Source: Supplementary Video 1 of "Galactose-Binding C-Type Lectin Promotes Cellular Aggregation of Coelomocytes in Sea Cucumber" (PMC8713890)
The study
The authors work with coelomocytes, the free cells of the fluid filling the body cavity of adult Apostichopus japonicus. This animal can expel its own intestine under stress, leaving a cut surface. They ask how coelomocytes respond to damaged tissue, testing pieces and extracts of intestine and other tissues on fresh coelomic fluid.

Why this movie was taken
To watch living coelomocytes on a glass slide with a piece of intestine present. As described in the methods, freshly cut intestine (about 5 mm square) is fixed to the slide with a drop of 1% agarose, and 50 µl of fresh coelomic fluid is added under a cover slip. Light microscopy; no stain or fluorescent marker is mentioned. Single view: the piece of intestine is the large dark object at lower right; the black side bars are only video borders. The caption states one image every 10 min for 1 h 30 min in total, but the file has more distinct frames than that implies, so the interval is uncertain. No clock or scale bar is visible.

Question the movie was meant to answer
How do coelomocytes behave over time near a piece of intestine, and if they move, where do they go?

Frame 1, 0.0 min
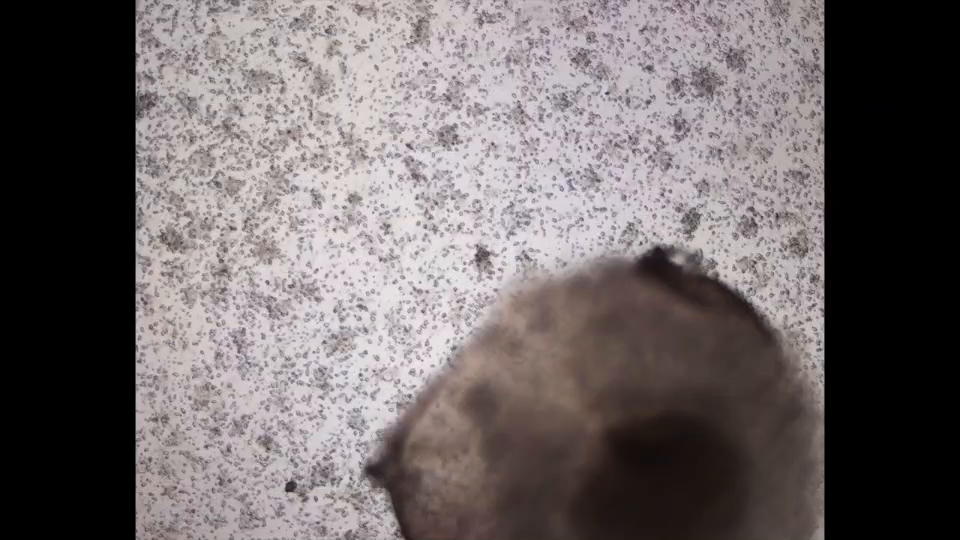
Coelomocytes, the free immune cells of the sea cucumber's body cavity, share a thin layer of their own fluid with freshly cut intestine, whose opaque mass blocks the light. In the animal they circulate around the gut. In echinoderms generally they include amoeboid phagocytes, rounder lymphoid-like cells and granule-filled spherule or morula cells, which engulf foreign material, release defence molecules and clump at injuries, since these animals lack a vertebrate-style fibrin clot. Unstained cells this small cannot be sorted into those types here.

The experiment probes whether damaged gut, which probably leaks cell contents and other soluble factors, recruits these cells from a distance. Directed migration should build cells up at the tissue edge and deplete the surroundings; random crawling or simple mutual adhesion would make clumps with no bias toward the intestine.

At this starting point the coelomocytes show no obvious recruitment: single cells lie throughout the fluid, about as dense far away as near the tissue, and no continuous cell layer lines its edge. Many have already gathered into small, loose clusters, including far from the gut, so early aggregation probably reflects handling and contact with glass rather than the intestine alone. One still frame cannot show whether any cell is moving.

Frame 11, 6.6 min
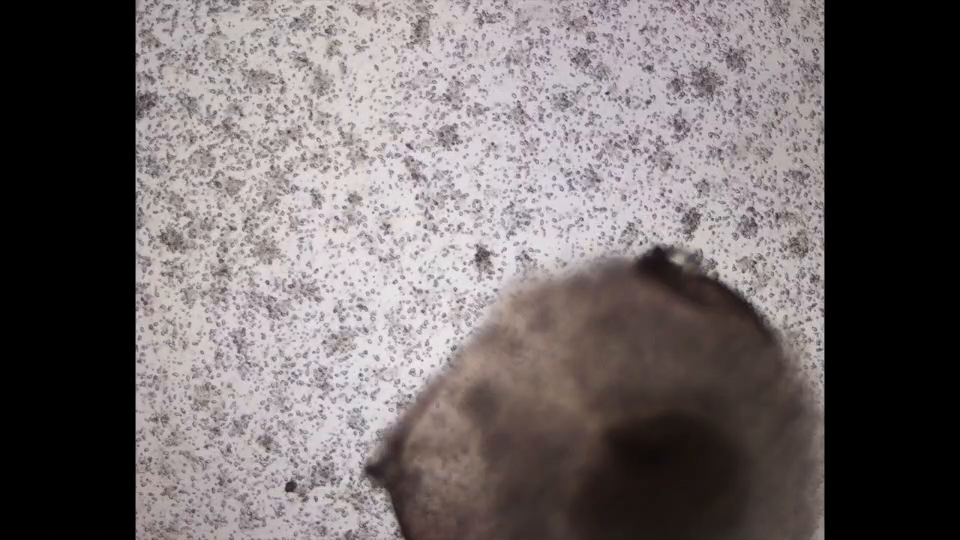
The coelomocytes show no visible change so far, and this probably says little about what they are doing. The single cells and loose clusters, both beside the tissue and far from it, keep exactly the same positions, and so does the intestine's outline. No cells have built up along the cut edge or thinned out around it.

Live cells suspended in a thin film of fluid would be expected to jostle, settle or begin to spread, so complete stillness of every cell is most likely one time-lapse image held on screen. It therefore cannot be used as a baseline showing settled cells or still fluid, and it gives no lag before a response. Soluble factors from the cut tissue may be spreading, and cells may be attaching and polarising, but neither can be seen here. Attraction to the gut is neither shown nor ruled out.

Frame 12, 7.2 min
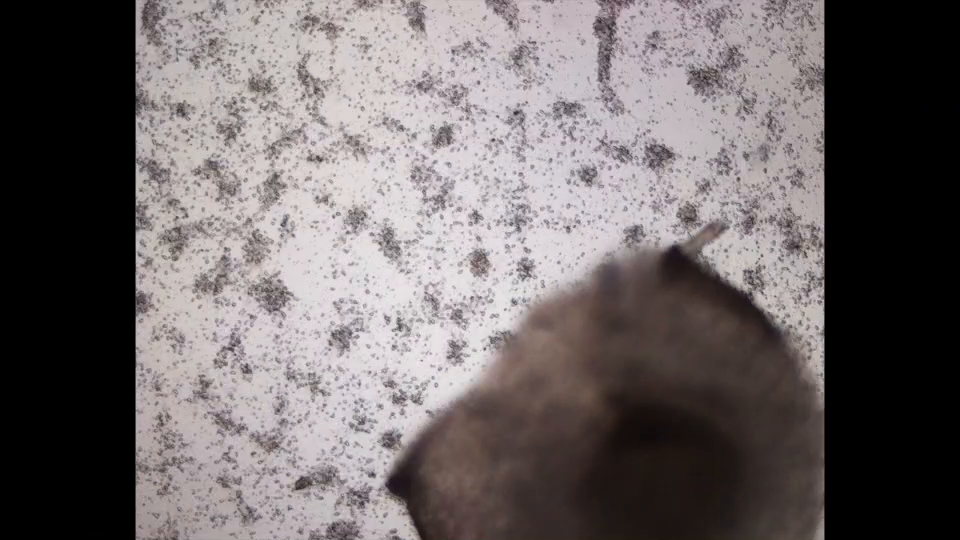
The coelomocytes are now aggregating across the whole field. Many cells that lay singly have joined denser clusters, leaving barer fluid between them, and far from the gut some clusters have become elongated, one of them a long strand. In another sea cucumber, coelomic fluid placed on a slide aggregates in a similar way: phagocytes catch other cells on their pseudopodia and draw them in, while fluid flow brings further cells (PMC12631484). That probably drives this too, though pseudopodia are not resolved here.

The clustering is not yet aimed at the intestine. Clusters form as readily far away as nearby, and although one touches the cut edge, no cell layer covers it. Glass contact, handling or a widely spread gut factor could each cause this; a tissue-free control would help separate them.

The intestine has itself shifted and changed outline. A thin projection now stands out from its apex, where only a pale flap lay against the edge before, perhaps through muscle contraction or loosening of the agarose, so distances to the tissue need care. So much change in a single step implies that real time passed between these two images, during which the paths of the cells were not recorded.

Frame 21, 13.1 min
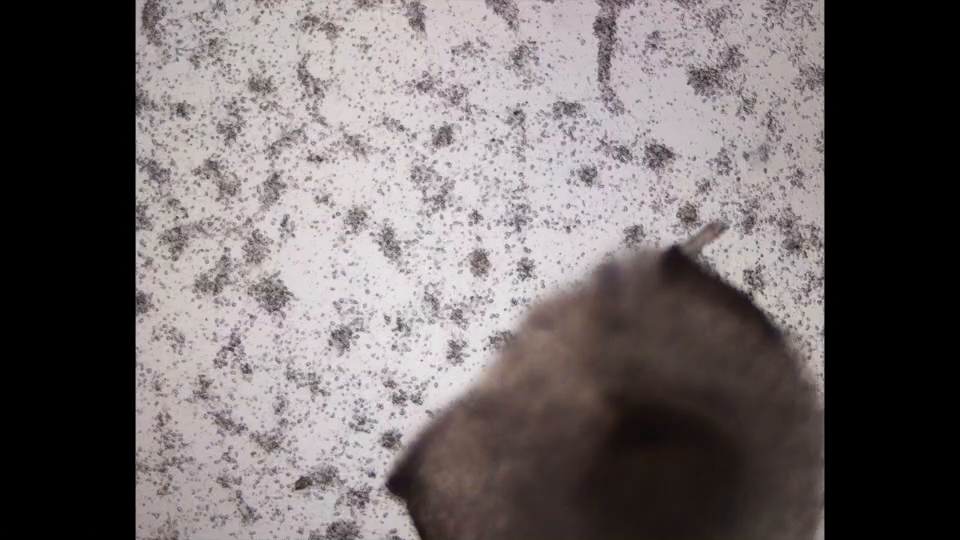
The coelomocytes show no visible change over this interval: the clusters, the long strand and even the loose single cells between them keep the same places, and the intestine keeps its outline and projection. The cluster at the cut edge has gained no cells, and aggregation has neither advanced nor reversed.

This probably says little about the cells' behaviour. Unattached cells in fluid would be expected to jostle at least slightly, and a field that had just reorganised so widely would be unlikely to stop everywhere at once, so this is most likely one time-lapse image held on screen. Aggregation is so far known only from one before-and-after step, so its speed, and whether cells crawled, were reeled in by their neighbours or were carried together, remain open.

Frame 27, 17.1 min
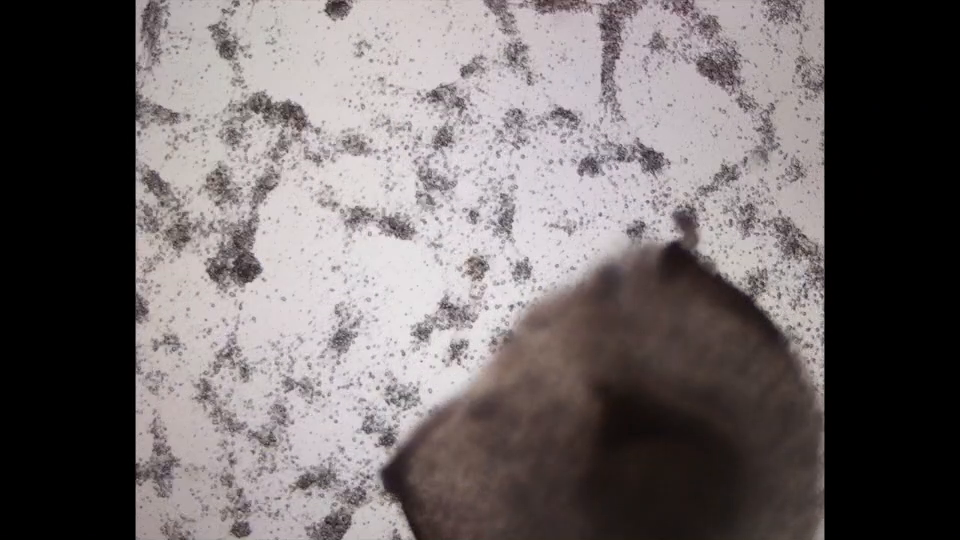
The coelomocytes are consolidating their loose clusters into fewer, denser aggregates joined by cords of cells, leaving wide, nearly cell-free fluid between them. Far from the gut, neighbouring clumps have become a branching chain ending in a compact knot, with fairly sharp borders. This fits cells adhering and pulling together. In another sea cucumber, neighbouring aggregates on a slide merge by mutual traction of phagocyte pseudopodia (PMC12631484); actomyosin probably powers such a pull here, though flow could also have helped.

There is still no clear bias toward the intestine. The strongest compaction is distant from it, though some clusters near the cut edge have also merged, and no continuous layer coats that edge. The gut's thin projection has bent so that its tip meets a cluster that already lay nearby. Cells may have stuck to it and pulled, or the projection may have moved by itself.

The reorganisation came as one abrupt step followed by complete stillness, supporting held time-lapse images, so neither crawling paths nor true speeds can be read.

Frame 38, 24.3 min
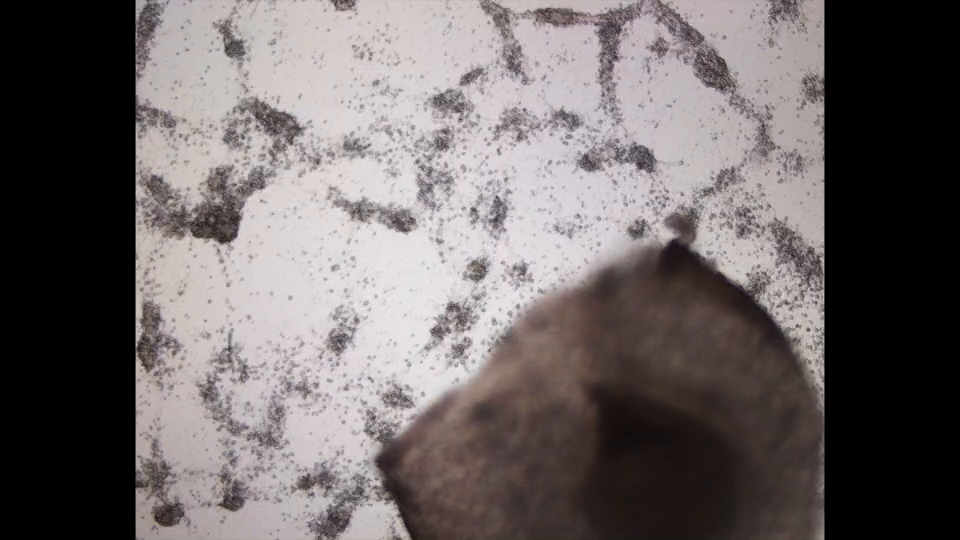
The coelomocyte network is contracting under its own tension. Far from the gut, the compact knot has been drawn back along its chain, away from the intestine, until it fused with neighbouring clumps; a larger first step did most of this and a smaller one tightened it. Its border now runs as a smooth inward curve into the adjoining cord, and a thin line of cells trails toward the clump it left behind, as expected of a stretched link. The most distant cords have likewise become straighter and denser, meeting at junctions.

Clusters near the gut and scattered cells barely moved, so bulk flow is unlikely and pulling between adherent cells, probably by actomyosin in linked phagocytes, is favoured over the flow I left open earlier.

The intestine is still not a clear target: its edge has gained no continuous cell layer, and the largest movement was away from it. The loose row of clumps beyond the projection has drawn in from its outer side, gutward by less than a cell's width, which could equally be the row compacting on itself. The projection has become shorter and rounder, whether pulled by attached cells or contracting itself.

The change again came as abrupt steps with stillness between, so it is sampled rather than followed.

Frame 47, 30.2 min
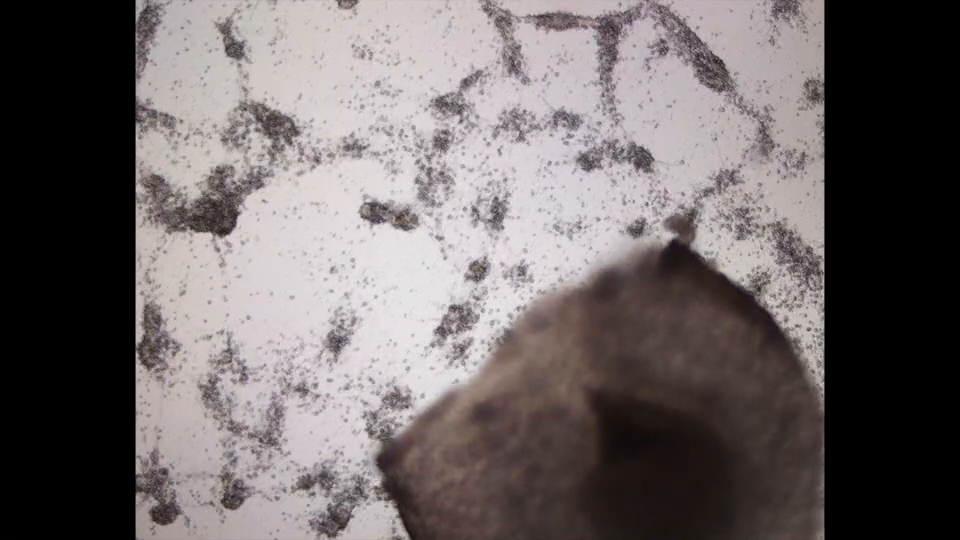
The coelomocyte aggregates keep contracting, now mostly within individual clusters. The clearest case is the elongated cluster in the open fluid between the distant aggregate and the gut: its loose, tapering tail has been drawn into a short, dense clump, while the end nearer the intestine stayed almost in place. That is shortening toward an anchored end, probably by actomyosin in linked phagocytes gripping glass or neighbours, rather than migration of the cluster toward the gut. Single cells in the fluid nearby barely shifted, which again argues against flow.

Elsewhere the large distant aggregate has rounded its lower tip and pulled slightly farther from the intestine, and two neighbouring clumps beyond the gut's projection look more continuously bridged. With shortening in opposite directions and no cell layer building along the cut edge, local tension still explains more than attraction to the gut.

The change came as one step after complete stillness, so the contraction's true speed remains unknown.

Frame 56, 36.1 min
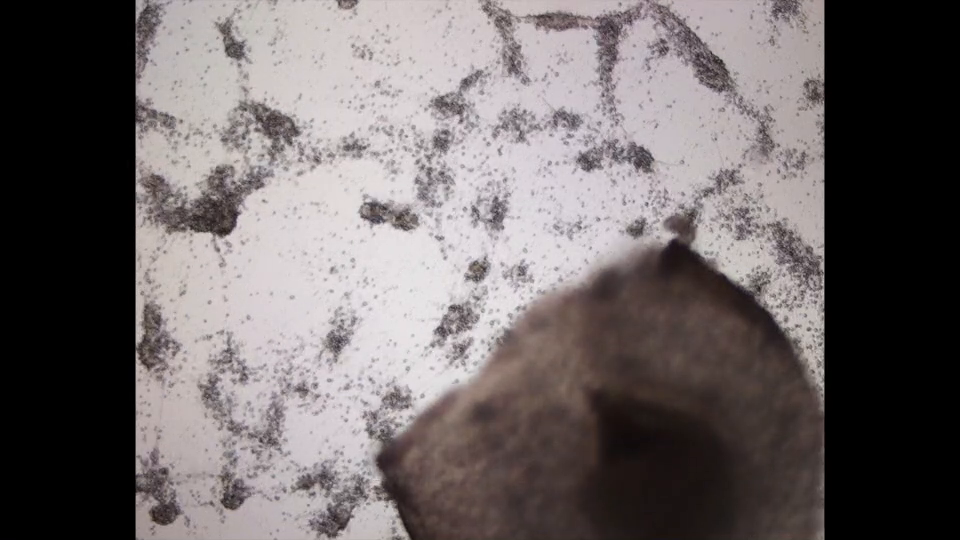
The coelomocytes show no visible change over this interval. The shortened cluster in the open fluid, the large distant aggregate, the cords that join at junctions far from the gut, and even the loose single cells between them all keep their places. The intestine also holds its outline and its short, rounded projection, and no cells have been added along the cut edge.

A network under balanced tension could stall, with each cord's pull matched by its grip on glass or neighbouring clumps. But unattached cells should still shift slightly, so this is more likely one time-lapse image held on screen, as before, and it should not be read as contraction having finished.

The balance of evidence is therefore unchanged: the coelomocytes have clumped and contracted locally, and neither recruitment to the intestine nor its absence at later times can be judged from this stretch.

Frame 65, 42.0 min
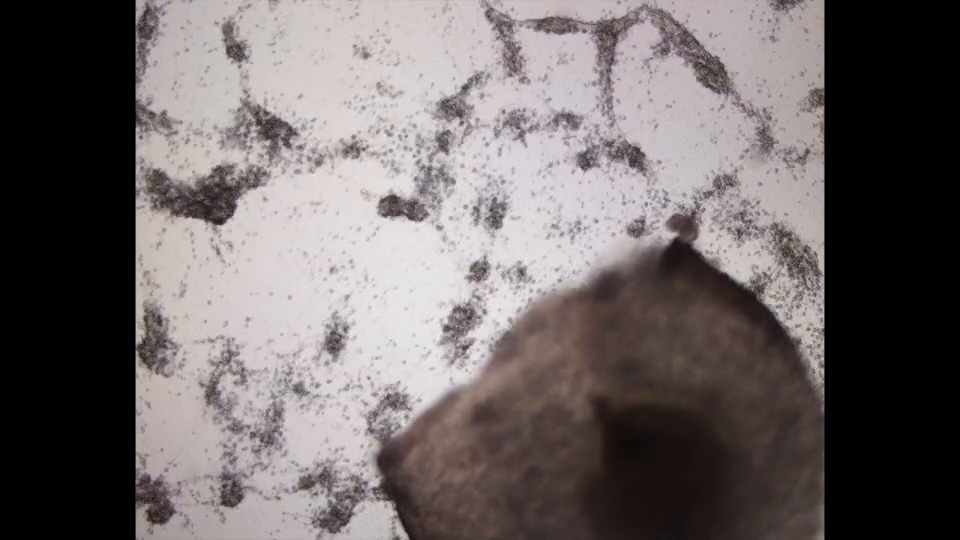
The coelomocyte aggregates are still contracting, so the preceding stillness was not the end of the process. The large distant aggregate has drawn its lower tip up into its own mass, again away from the intestine, leaving a few trailing cells behind. The short cluster in the open fluid has become a smooth-edged, compact clump. Beside the gut's blunt corner, two loose groups of cells have joined into an arc whose lower end lies against the tissue. Scattered cells between the clusters hardly moved, so adherent cells are probably still pulling on one another through actomyosin.

The short cluster's gut-facing end, which I called anchored, has now slid slightly toward the neighbouring clumps and the intestine. Its grip may be yielding, or thin links to those clumps may be pulling it; with the large aggregate moving the other way, this is weak evidence for attraction. The arc formed from cells already beside the corner, so it does not show recruitment either, and the cut edge has gained no cell layer.

Contraction came in two similar steps separated by complete stillness, which fits successive held time-lapse images; what the cells did between those images, steadily or in bursts, is not recorded.

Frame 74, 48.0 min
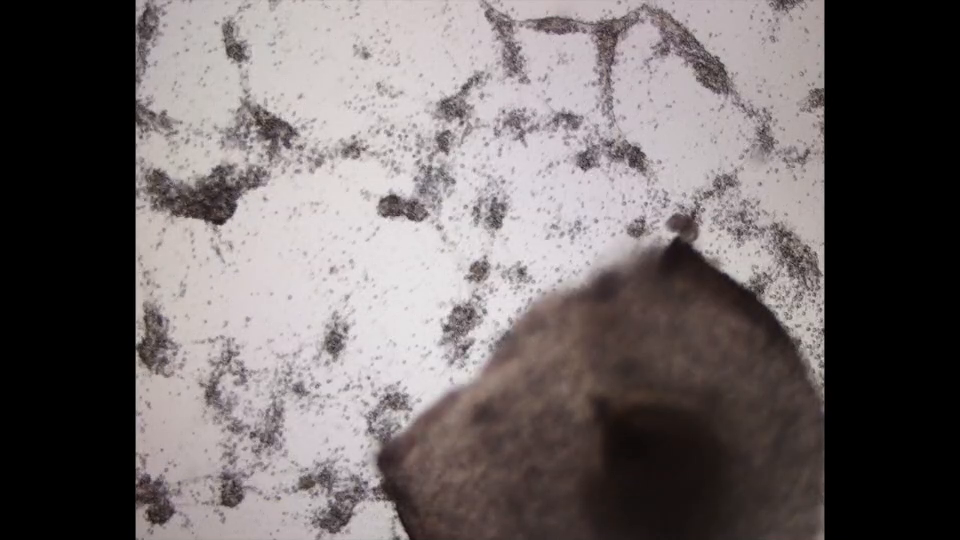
The coelomocytes show no visible change over this interval. The compact clump in the open fluid, the large distant aggregate with its few trailing cells, the arc of cells at the gut's blunt corner and the loose clusters beside the cut edge all keep their shape and place, as do the single cells between them. The intestine keeps its outline and rounded projection, and its edge has gained no cell layer.

As before, even the unattached cells are motionless, so this is most likely one held time-lapse image rather than a network that has reached balanced tension. Whether the short cluster keeps sliding toward its neighbours and the gut, which would distinguish a yielding grip from a sustained pull, cannot be judged from this stretch.

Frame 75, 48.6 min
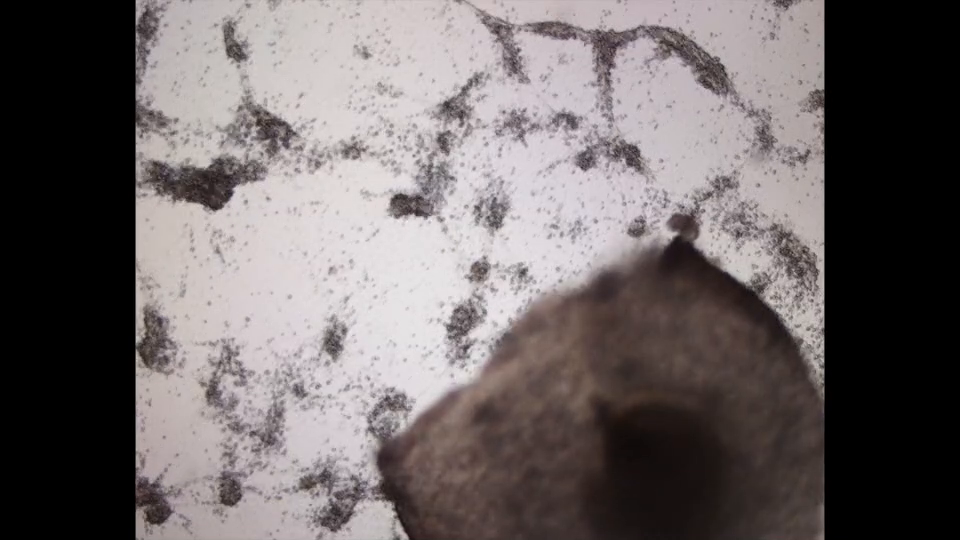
The coelomocyte aggregates have resumed contracting, so the stillness at 48.0 min was again not an endpoint. The large distant aggregate has drawn its lower tip further into its mass, away from the intestine, and now has a denser, smoother border. The few cells it left behind stayed in place, so these have probably lost mechanical connection to it and remain stuck to the glass.

The short cluster in the open fluid answers part of the question I left open: its two lobes have merged into one compact block, and its gut-facing end has slid further, alongside the neighbouring clump. A continued pull through cell links to that clump now seems likelier than a grip that simply yielded, and such a pull needs no attraction to the gut. The distant cords have also thinned and tightened, as expected under tension.

The cut edge still has no cell layer, so local, probably actomyosin-driven compaction remains the best-supported response.

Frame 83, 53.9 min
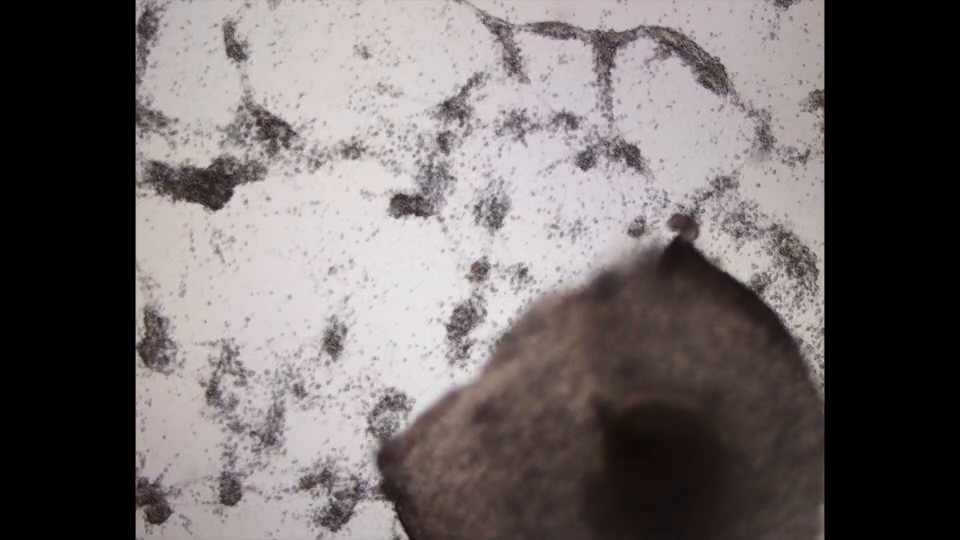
The coelomocytes show no visible change over this interval. The large distant aggregate, the merged clump in the open fluid, the tightened cords and the cells left stuck behind all keep their places, as do the single cells. The loose clusters closest to the intestine have neither spread onto it nor closed the gap to its edge, and the intestine itself keeps its outline.

With even the loose cells motionless, this is most likely again one held time-lapse image, so it cannot show that contraction has ended or that the links pulling on the merged clump have relaxed. The evidence still favours local adhesion and contraction over recruitment to the gut. A slower attraction would show only in later images, as the nearest clusters shifting together toward the cut edge while more distant ones followed.

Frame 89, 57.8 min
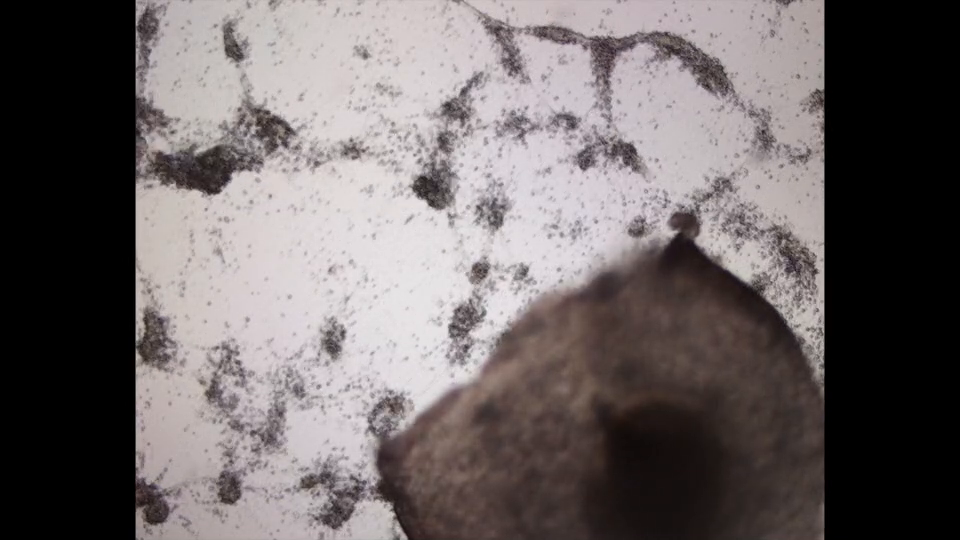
The coelomocyte aggregates have contracted another step, and the merged clump in the open fluid has now been drawn into its neighbour. Its protruding end has pulled in and the block has become a rounded, dense mass continuous with the looser cells above it. This strengthens the case for a pull through cell links, probably by actomyosin in linked phagocytes. The clump moved roughly parallel to the nearest cut edge, coming no clearly closer, so its earlier slide gutward is better read as travel toward the neighbouring clump.

The large distant aggregate has also lifted farther from the intestine, toward the clumps behind it. Single cells in the fluid between the two masses barely moved, so flow is again unlikely.

The loose clusters nearest the gut have tightened only slightly, without shifting together toward it, and the edge still has no cell layer. The change came as one early step followed by stillness, so its speed remains unknown.

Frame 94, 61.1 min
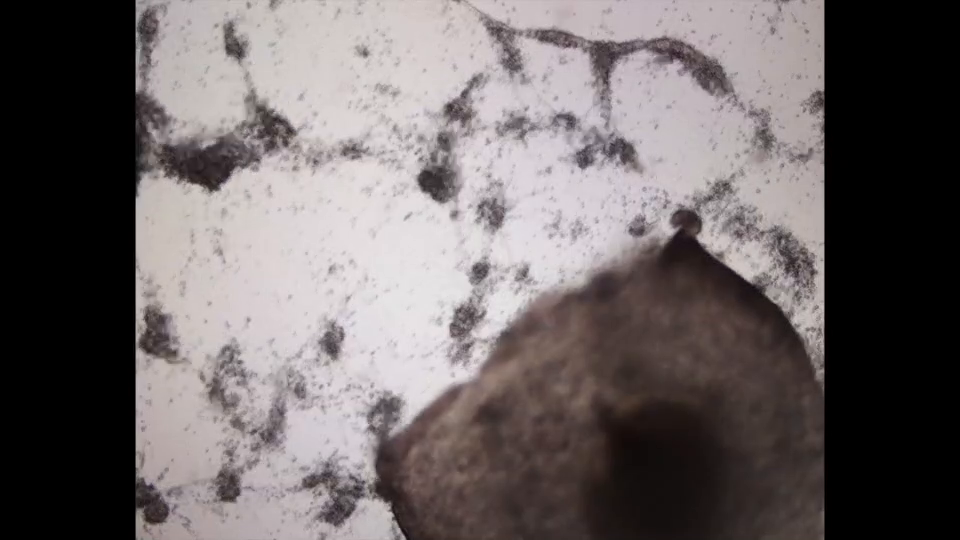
The coelomocyte aggregates take another contractile step, and one beside the intestine changes clearly. The loose, ring-like cluster next to the gut's blunt corner has drawn together and become denser, though small gaps remain among its cells, and it now appears to bridge to that corner through a dark neck. Cells gripping one another, and perhaps the tissue, probably compacted it by the same actomyosin contraction as elsewhere. This could be early attachment to damaged gut, but the cluster already lay there, so it is not evidence of recruitment from a distance.

Far from the gut, the large aggregate has thickened, shifting slightly along its chain rather than lifting farther away. The rounded mass in the open fluid has been pulled a little further into the cells above it. The image is softer, so the apparent thinning of single cells cannot be read as their joining clusters.

The gut is not a fixed target: its flank beyond the projection has edged outward by about half a cell's width toward the loose row of clumps there. Most of the cut edge still lacks a cell layer, so local compaction remains the dominant response.

